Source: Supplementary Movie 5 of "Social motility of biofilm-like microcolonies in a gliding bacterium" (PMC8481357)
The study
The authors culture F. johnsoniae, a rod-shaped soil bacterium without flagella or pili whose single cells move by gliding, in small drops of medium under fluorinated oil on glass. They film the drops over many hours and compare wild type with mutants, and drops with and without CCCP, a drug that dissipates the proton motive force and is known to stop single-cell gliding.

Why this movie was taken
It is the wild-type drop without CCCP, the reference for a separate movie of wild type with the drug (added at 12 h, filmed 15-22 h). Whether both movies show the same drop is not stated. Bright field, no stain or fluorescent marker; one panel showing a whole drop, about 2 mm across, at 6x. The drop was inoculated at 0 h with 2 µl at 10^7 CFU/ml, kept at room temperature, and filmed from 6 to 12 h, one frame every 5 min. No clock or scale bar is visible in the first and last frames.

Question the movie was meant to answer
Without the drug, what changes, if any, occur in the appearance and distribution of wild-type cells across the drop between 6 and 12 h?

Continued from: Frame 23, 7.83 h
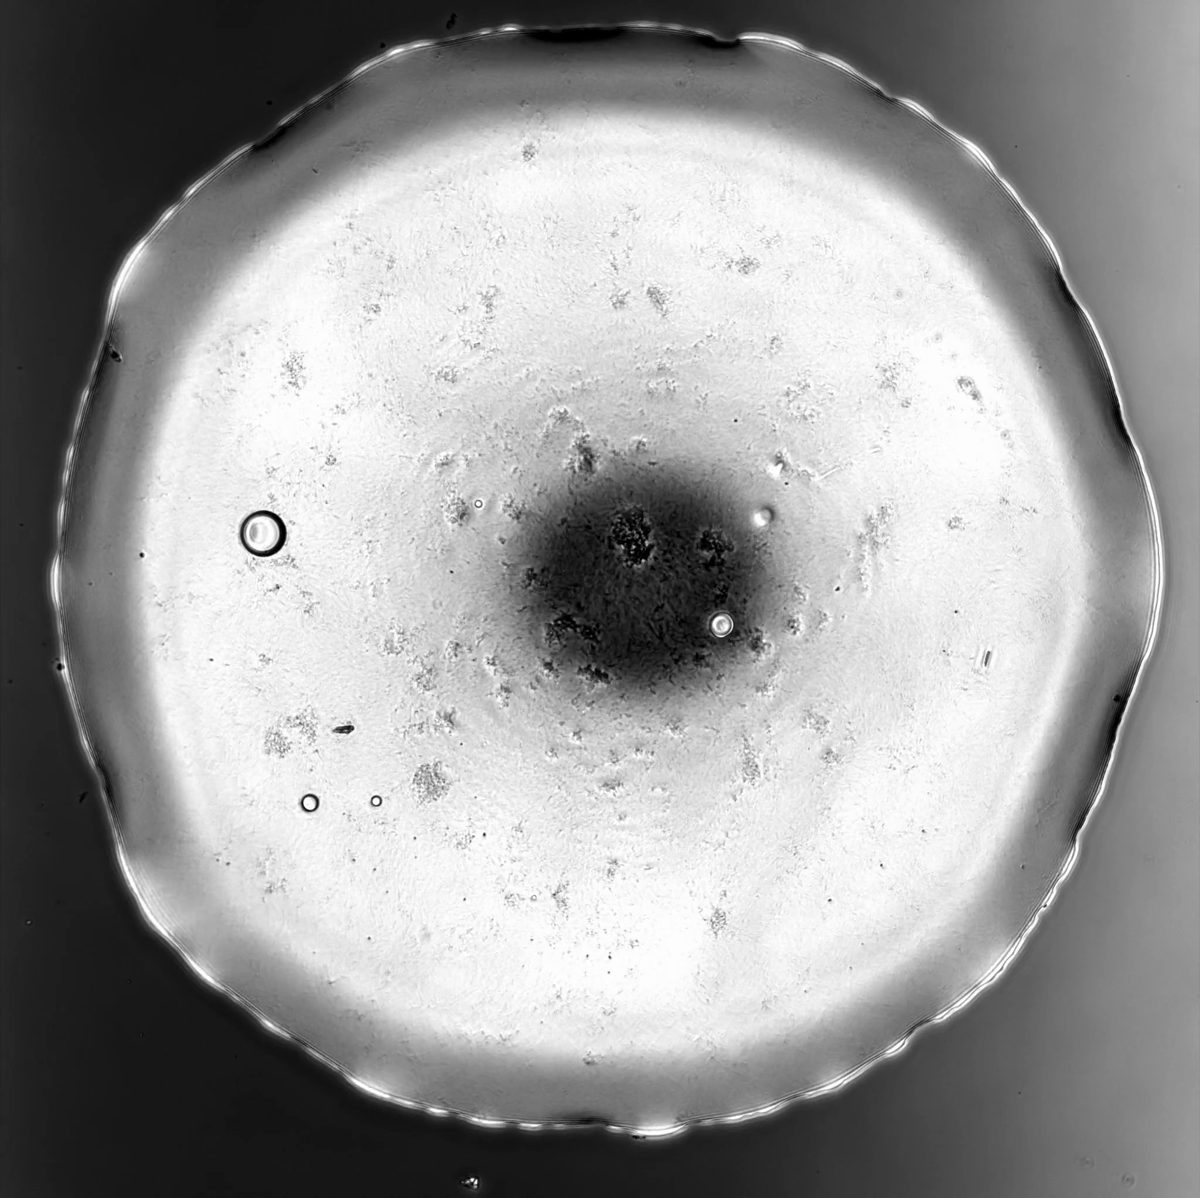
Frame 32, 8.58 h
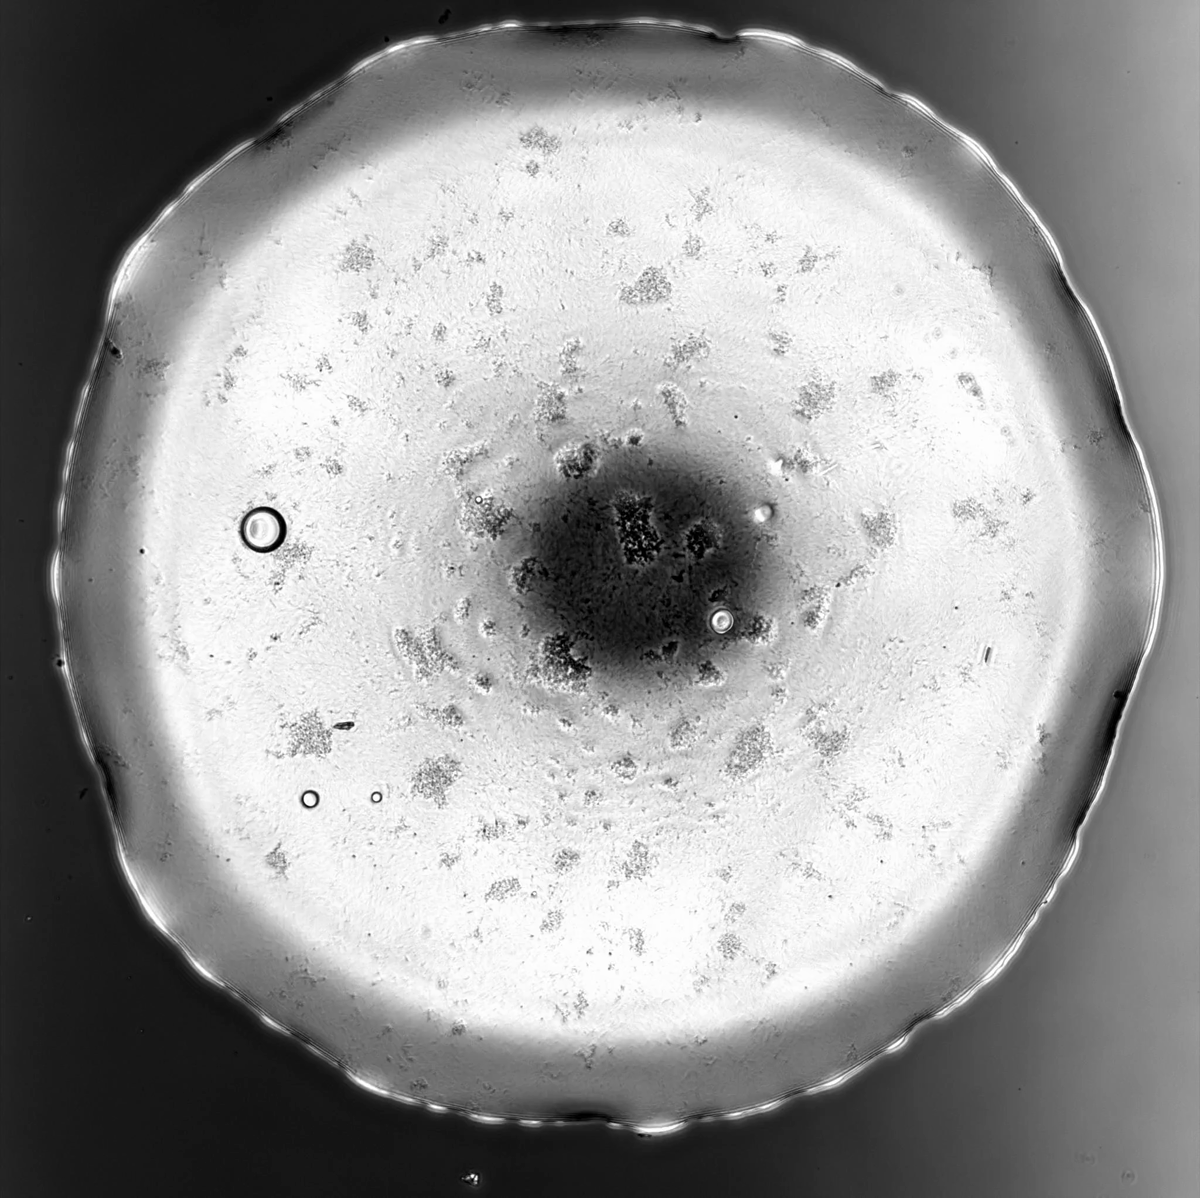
The wild-type population is now aggregating faster: cells are joining local groups well ahead of any loss. Dense clusters cover about 5.5% of the drop outside the dark centre, up from about 2.2% at 7.83 h, and small ones are now visible in the outer zone near the rim. The upper central cluster has held its place while growing to about 125 µm long and 80 µm wide.

Neighbouring groups also appear to combine. Below and left of the centre, separate pieces still present at 8.17 h form one broad body by 8.50 h, and loose patches below and right of the centre consolidate over the same period. Remodelling continues: near the lower rim, one group gives way to two adjacent ones.

Division may have supplied up to about a doubling, but dense cover has more than doubled and joining patches requires rearrangement. Gliding probably brings cells together, with greater density and adhesion retaining more of them, though passive sticking remains possible. Widely separated growing clusters argue against collection by one central flow, and the persistent grain still leaves cells to recruit.

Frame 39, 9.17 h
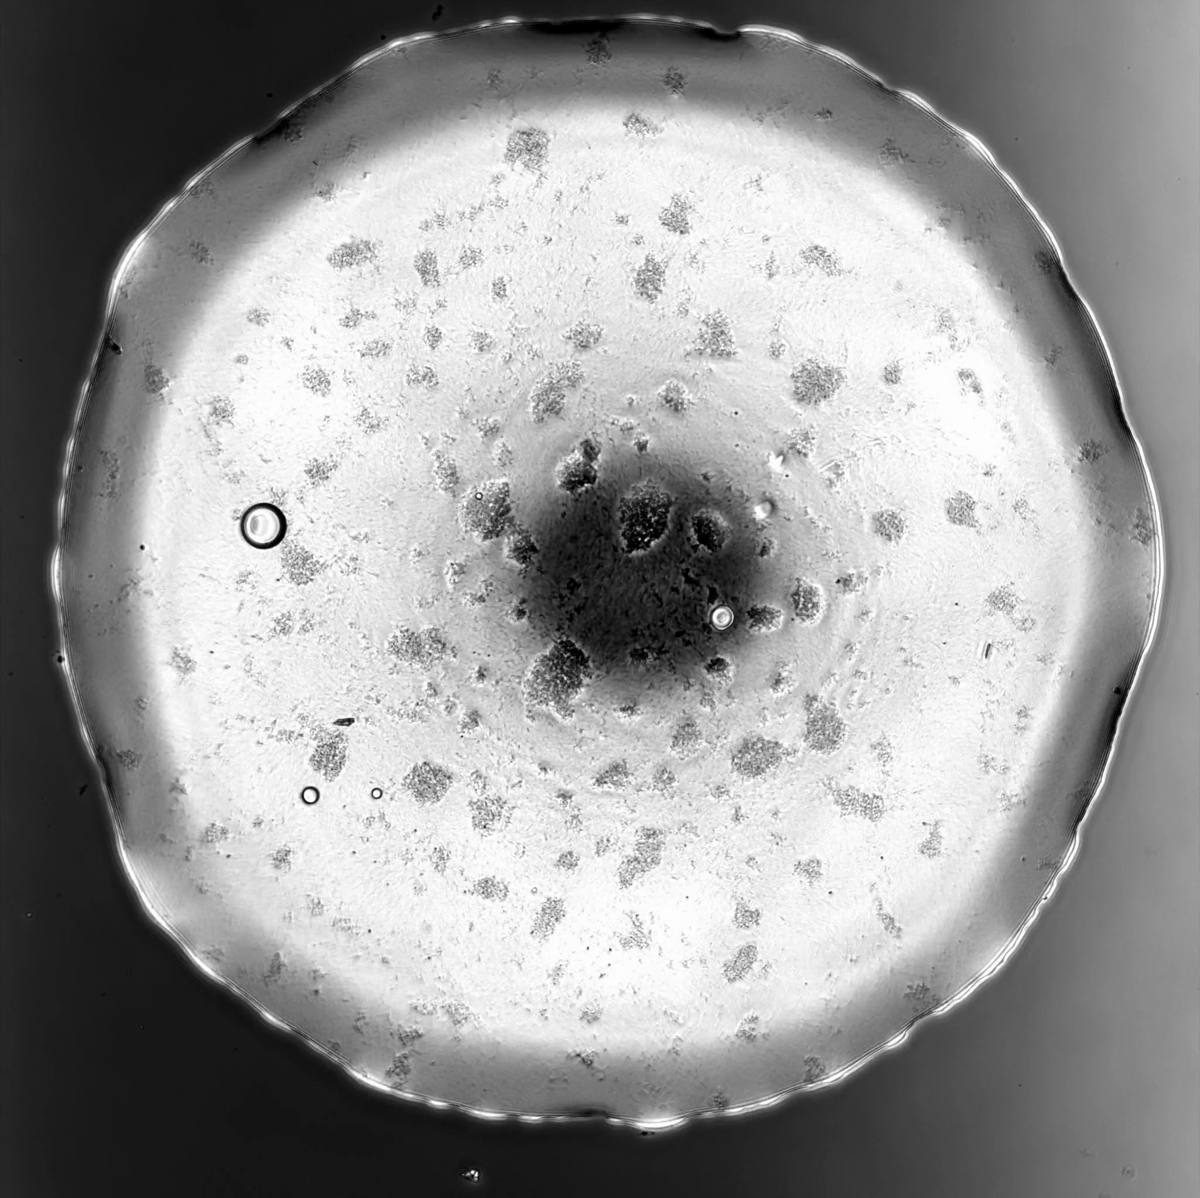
The wild-type clusters are becoming more cohesive as well as larger: cells are packing into denser bodies with fewer open branches. The upper central cluster changes from an angular, gapped patch into a rounded body about 100 µm across, while staying roughly in place. Loose groups near the right edge and upper rim also tighten, and small patches toward the lower right join into one elongated group by 9.00 h. In the outer zone, where little was gathered at 8.58 h, distinct clusters now lie close to the rim all around the drop.

Rounding suggests that cells stick strongly enough to reduce exposed edge yet remain mobile enough to rearrange, probably by gliding over one another. Darker interiors may mean that cells are piling into layers, though bright field cannot measure thickness. Cohesion is not yet fixed: the cluster below and left of the centre rounds up by 8.83 h, then becomes lobed again. Large neighbours remain separate and dispersed grain persists, so aggregation is still local.

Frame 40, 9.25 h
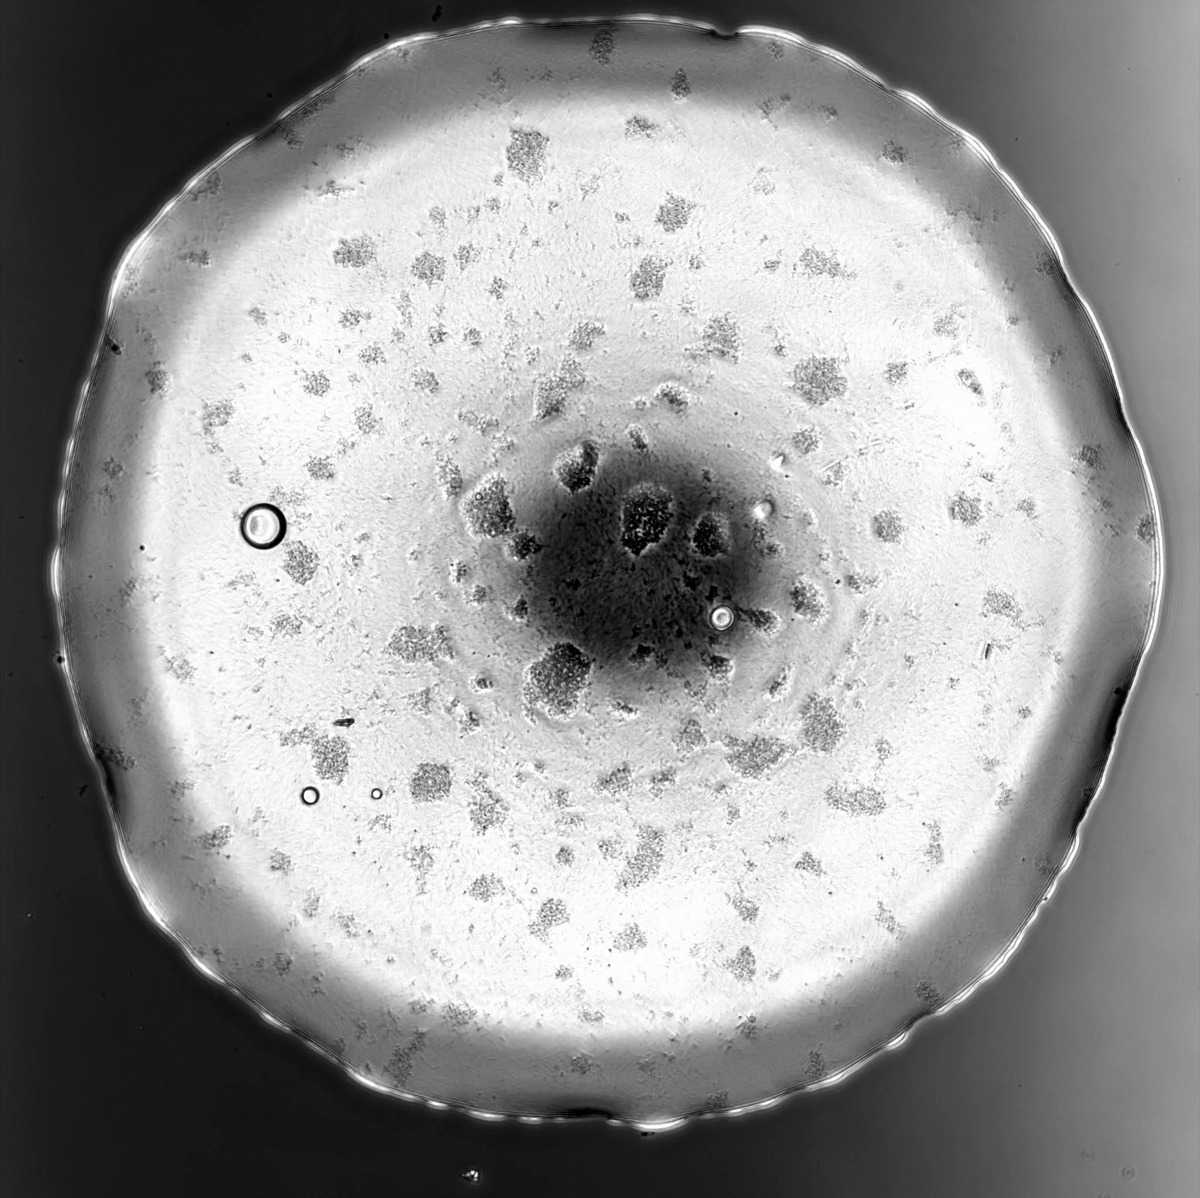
The wild-type cells are still remodelling their clusters while net gathering goes on: in these five minutes dense-cluster cover rises slightly, from about 9 to 9.7% of the drop outside the dark centre. Below and left of the centre, the lobed cluster draws back into a smoother, denser oval, so its cohesion fluctuates without being lost. Toward the lower rim, a sparse, open patch gathers into a compact body roughly 50 µm across, and two touching pieces farther in become one continuous arc. These changes are too fast for division and require existing cells to move, probably by gliding over the glass and one another.

Cells elsewhere loosen or spread: a rounded cluster right of the centre becomes ragged, and the broad one below and right of the centre turns angular, extending toward its neighbour without merging. Most large clusters hold their places while their edges change in different directions. That fits locally mobile cells in anchored groups better than one drop-wide flow, though local currents and passive sticking remain possible. Dispersed grain still persists between them.

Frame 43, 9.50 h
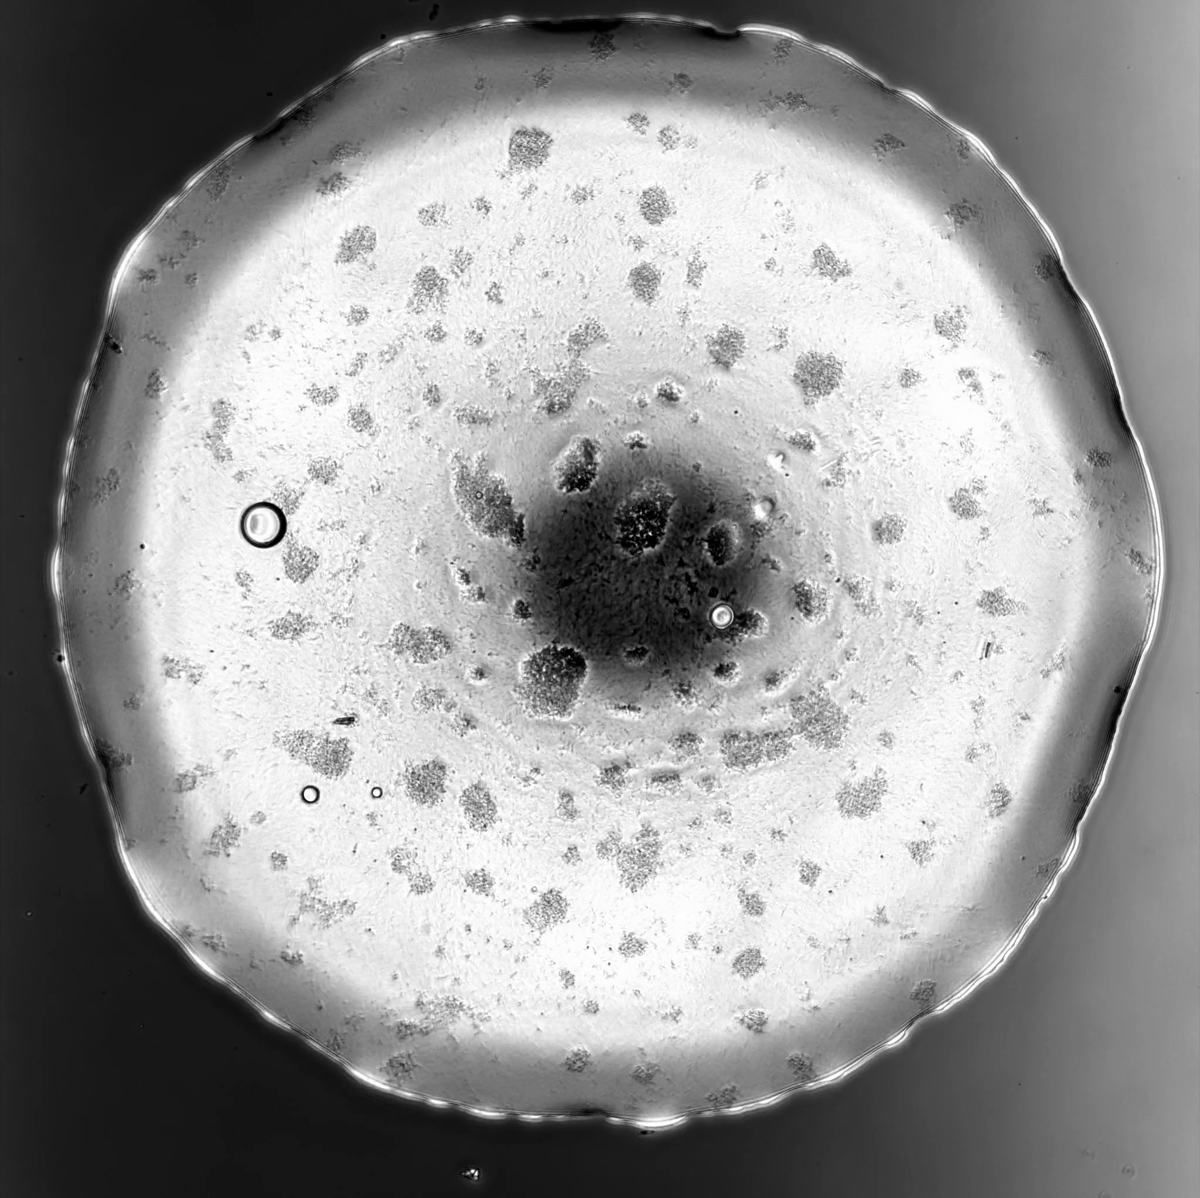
The wild-type clusters are beginning to join their neighbours, so aggregation now proceeds partly by fusion as well as by recruiting dispersed cells. Left of the centre, a large cluster and the small one beside it connect by 9.33 h, then draw out with adjoining patches into one body approaching 200 µm long. Below and right of the centre, the two neighbours that had not merged at 9.25 h nearly touch, part slightly, then meet by 9.50 h, though their outlines remain distinct. Contact therefore seems tentative before cells bridge the gap.

Other groups tighten within 5-15 minutes: several ragged clusters above the centre and near the lower rim round up, while an elongated one toward the lower right opens into lobes at 9.42 h before compacting. Mobile, adhesive cells probably glide across these contacts and rearrange, because division is too slow. Nearby clusters join while distant ones stay put, which favours local interactions, though local currents could help close gaps. Dispersed cells still remain between clusters.

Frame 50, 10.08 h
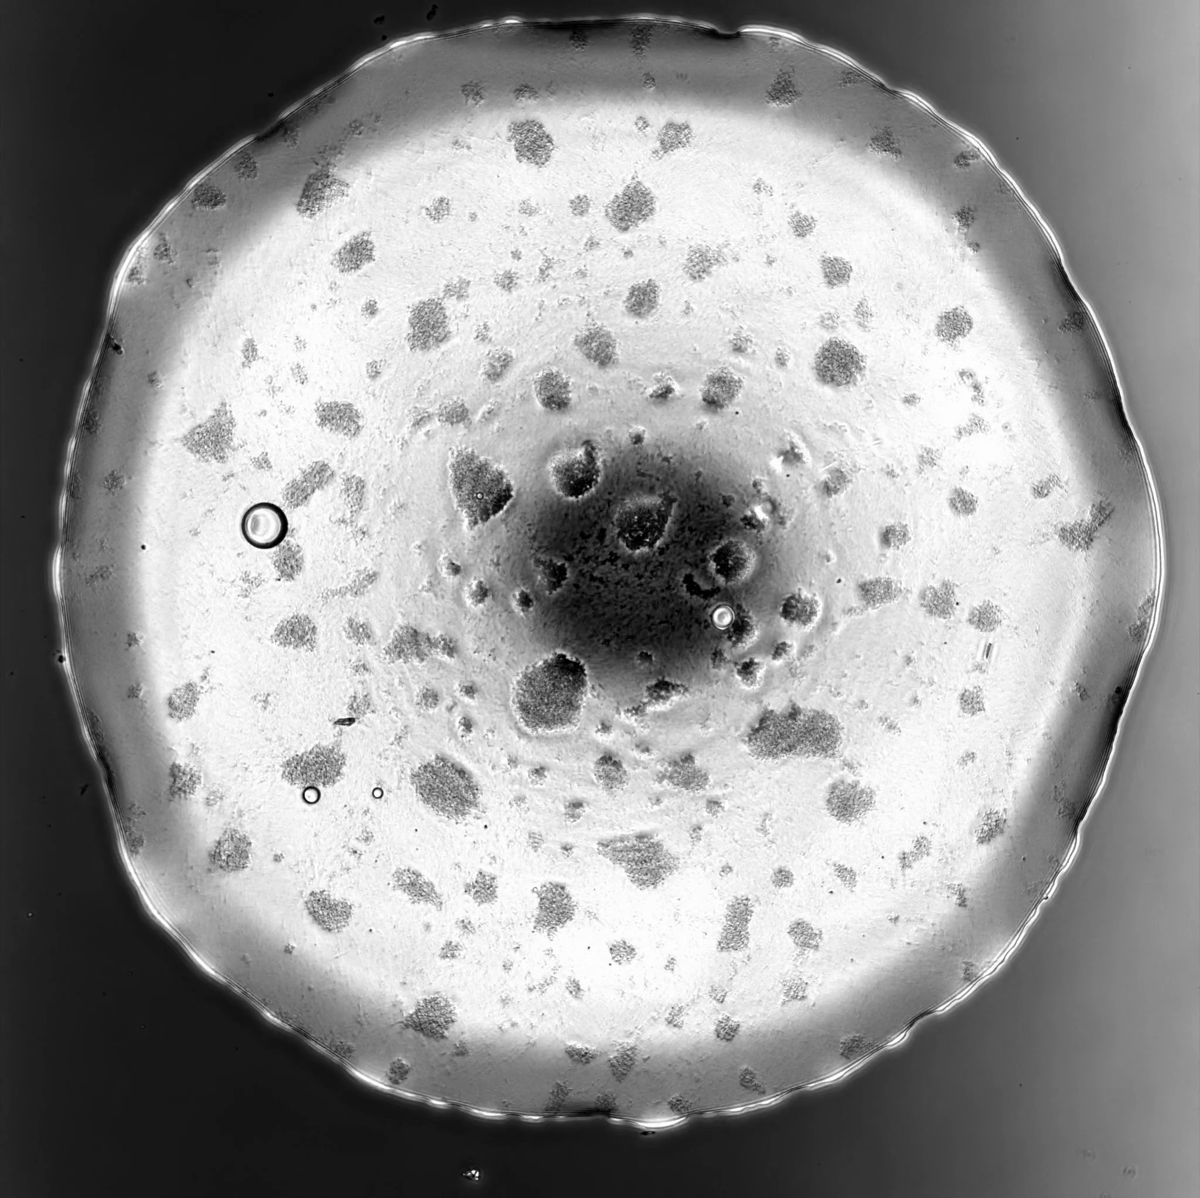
Fusion of wild-type clusters now goes to completion: neighbours meet, bridge, then contract into one body. Below and right of the centre, the pair whose contact looked tentative at 9.50 h shares a bridge by 9.67 h, becomes continuous by 9.83 h, then shortens from about 210 to 165 µm. Nearer the lower rim, two clusters draw closer and join into a bar between 9.92 and 10.00 h. Below and left of the centre, two more are replaced by one larger body.

The drawn-out cluster left of the centre also compacts, and loose patches near the rim gather. Contraction after joining resembles the coalescence of a viscous liquid, suggesting cohesive contacts among cells that can still rearrange, probably by gliding. Pairs close along different directions, which fits local attraction or chance contact better than one shared flow, though local currents remain possible.

Some groups stay irregular, and fine grain between clusters shows that recruitment is incomplete.

